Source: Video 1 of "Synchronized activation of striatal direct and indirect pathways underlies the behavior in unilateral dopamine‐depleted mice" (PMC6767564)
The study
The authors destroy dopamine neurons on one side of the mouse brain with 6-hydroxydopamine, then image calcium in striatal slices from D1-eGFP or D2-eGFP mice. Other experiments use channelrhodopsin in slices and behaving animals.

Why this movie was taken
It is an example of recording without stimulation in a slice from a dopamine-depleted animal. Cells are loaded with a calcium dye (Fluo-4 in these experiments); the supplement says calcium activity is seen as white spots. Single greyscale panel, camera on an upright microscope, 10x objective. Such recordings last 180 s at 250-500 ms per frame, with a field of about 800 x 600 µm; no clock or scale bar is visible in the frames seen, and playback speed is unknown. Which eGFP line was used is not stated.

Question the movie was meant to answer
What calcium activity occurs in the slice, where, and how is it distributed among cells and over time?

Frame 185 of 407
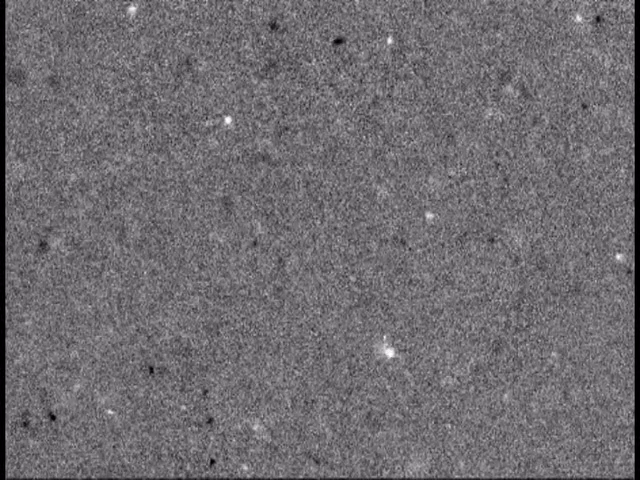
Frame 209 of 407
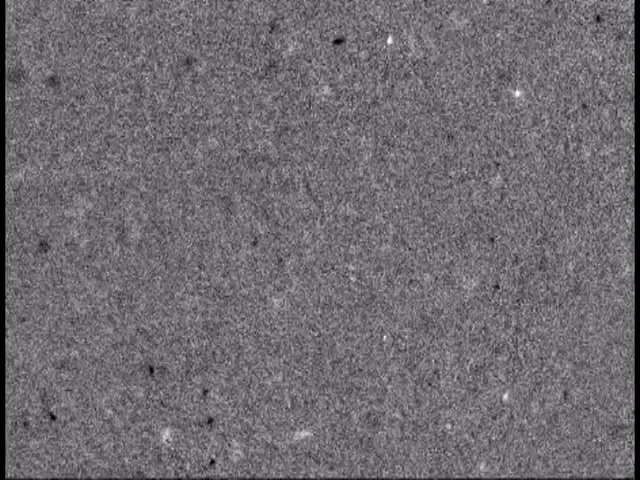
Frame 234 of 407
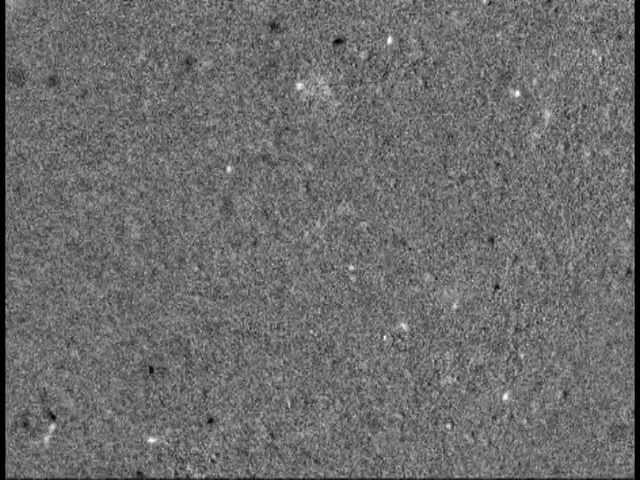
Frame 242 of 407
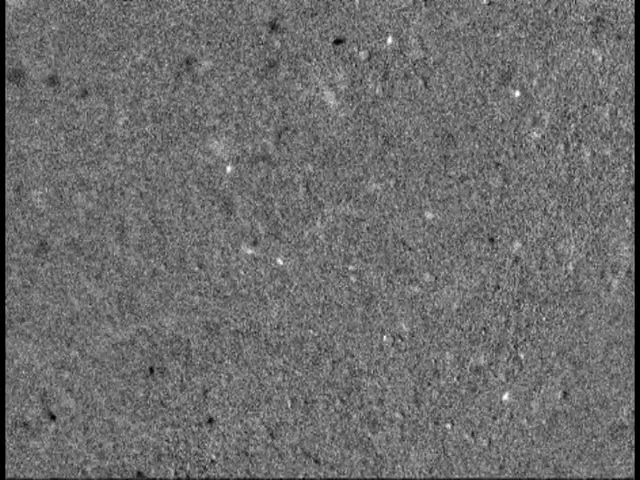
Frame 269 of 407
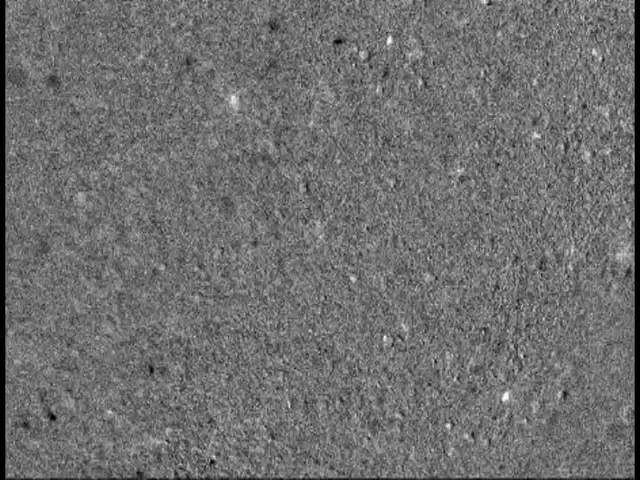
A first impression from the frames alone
Possible small recurring ensemble: two separated sites seem to be active in the same windows several times. In the close-ups, both sites appear lit in frame 163, in 242-252, around 296-306 and around 374-377. One is lit without the other near 178-193 and 354-365. The central cell joins at 163 and 377, so a similar three-site set seems to return late in the recording. The notes call activity asynchronous, and their shuffle test would miss groups smaller than about eight cells. A repeating group of two or three is what that test cannot see. Basis: the overlaps are from sparsely sampled frames and some episodes are faint; a shared assembly is inference. With many recurrent sites, some repeated overlap is expected by chance.

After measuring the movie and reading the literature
Two striatal spots overlap no more than chance
Two spots in a dopamine-depleted brain slice do light up repeatedly and partly overlap in time, but each stays lit so long that this much overlap is expected by chance, so one recording gives no evidence that they form a small team.

What could not be tested comes first: one recording, about five episodes per site, no naive control slice and no blockers, so cause and cell type stay open.

The proposal was that two spots right of centre, sometimes joined by a central one, form a small team. The spots are real: after removing local background and slow drift each is a compact source that brightens about five times and goes dark between. The sampled frames were mostly read correctly. Both are lit at 163, 242-252, 303-306 and 374-377, and the central spot joins at 163 and 377. Two details change: B is weakly lit near 185-193, and it is dark at 296, where a neighbouring diffuse patch glows.

The issue is whether they coincide more than unrelated sites would. A is lit for 63% of frames, B 47%, C 49%. A and B share 90 frames against 77 expected from lit time. Sliding one trace along the other matches their correlation in about 30% of shifts; the three-way overlap has p=0.22. All five episodes of each touch the other, which is what catches the eye, but shifted data do so in 20-66% of cases. Onsets match within 5 frames in 2 of 5 cases (p=0.29) and within 12 in 4 of 5 (p=0.19), and allowing a lag does not help (p at least 0.49). B is lit for some 20 frames from 349 with A dark. A-B ranks 825th of 6,871 pairs.

Some numbers point the other way. Few random triples share as many frames (0.035%), and A-B is second by Jaccard among the most recurrent sites. Both measures reward long lit time, which the shift tests hold fixed. An excess of correlated pairs appears if sites with two episodes are included (p=0.009, uncorrected), but not at stricter cut-offs, and A-B does not contribute.

The single-pair test can see a team: implanted partners sharing five, four or three of A's episodes were found every time, and stimulated slices in Video 2 show clear co-activity where this movie's mean correlation is zero. Implants were tight copies, so loose coupling remains possible.

The paper concerns larger groups, coactivity peaks and three dispersed states, with slow transients removed by eye. My sites were not curated so, and this does not refute their figures. Repeated participation of particular striatal cells in slow synchronous activity is already published.

Verdict: genuine recurrent spots, chance-level overlap, no evidence for a small assembly.

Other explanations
1. Tightly coupled small assembly A-B(-C) (about 3%). For: 5 of 5 episodes touch; three-way overlap at 158-169, 251-267 and 374-392. Against: p about 0.3, B lit from 349 for about 20 frames with A dark, C active with neither at 218-233; tight implants would have been found.
2. Loose or delayed coupling, neuronal or slow glial/mGluR5-type (about 7%). For: A rises over 5-15 frames; 4 of 5 B onsets lie within 12 frames of an A onset; synchronous slow oscillations are published. Against: that onset count has p=0.19 and lagged correlation p is at least 0.49; no excess of correlated pairs among sites with at least 3 episodes (61 against 59.6, p=0.44) or at least 4 (14 against 20). Sites with at least 2 episodes show an excess (224 against 186, p=0.009), uncorrected for the four cut-offs tried, and A-B contributes nothing to it (r=0.22, below the 0.5 cut).
3. Drift, focus or compression artefact making the spots (under 2%). For: monotonic relief-like drift, strong frame-to-frame correlation. Against: sites go on and off in place; inverted-contrast control gives 4 detections against 289.
4. Optical spill-over (under 1%): about 118 µm apart with dark tissue between.

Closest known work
Nearest: PMC3893197, Tamura 2014 (opened, passages). Same: unstimulated acute striatal slices, long recurrent calcium events (putative-neuron median 18 s, 5% over a minute), specific cells repeatedly in synchronous peaks above chance by Monte Carlo. Differs: not dopamine depleted, recordings over 1000 s, significance shown. Left as new here: nothing, since A-B does not exceed chance.
PMC6767564 (source, opened): same preparation, large recurrent states, no pair test.
PMC9893717 (opened, passages): ensembles in depleted slices with surrogate tests; groups, not pairs.
PMC11188713 (opened, passages): slice data and model, long-lasting dominant assemblies after depletion.
PMC6927941 (opened, passages): slow striatal calcium oscillations, store-operated channels; no pair analysis in passages read.
Jáidar 2010, PMC6633342: could not be opened; known only through citations.

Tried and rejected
Rolling and linear baselines, six thresholds, Jaccard, correlation, lag-tolerant correlation, onset coincidence at four windows, episode-touch test: none put A-B outside chance. Family-wise tests at cut-offs of 2, 3, 4 and 5 episodes: by correlation no pair anywhere exceeds the null 95% maximum (best 0.865). By Jaccard the top pair among sites with at least 5 episodes (0.65, not A-B) exceeds its null 95% (0.62); not at cut-offs 2-4. Population coactivity: maximum 37 sites, null 95% 41; variance 17.3, null 95% 27.0. The p=0.009 excess at the 2-episode cut-off was absent at stricter cut-offs and in the 120 strongest sites (191 against null 95% 196). In Video 2 the family-wise maximum is weakly informative because stimulus responses recur; mean correlation and counts were used. Seconds per frame are unknown.

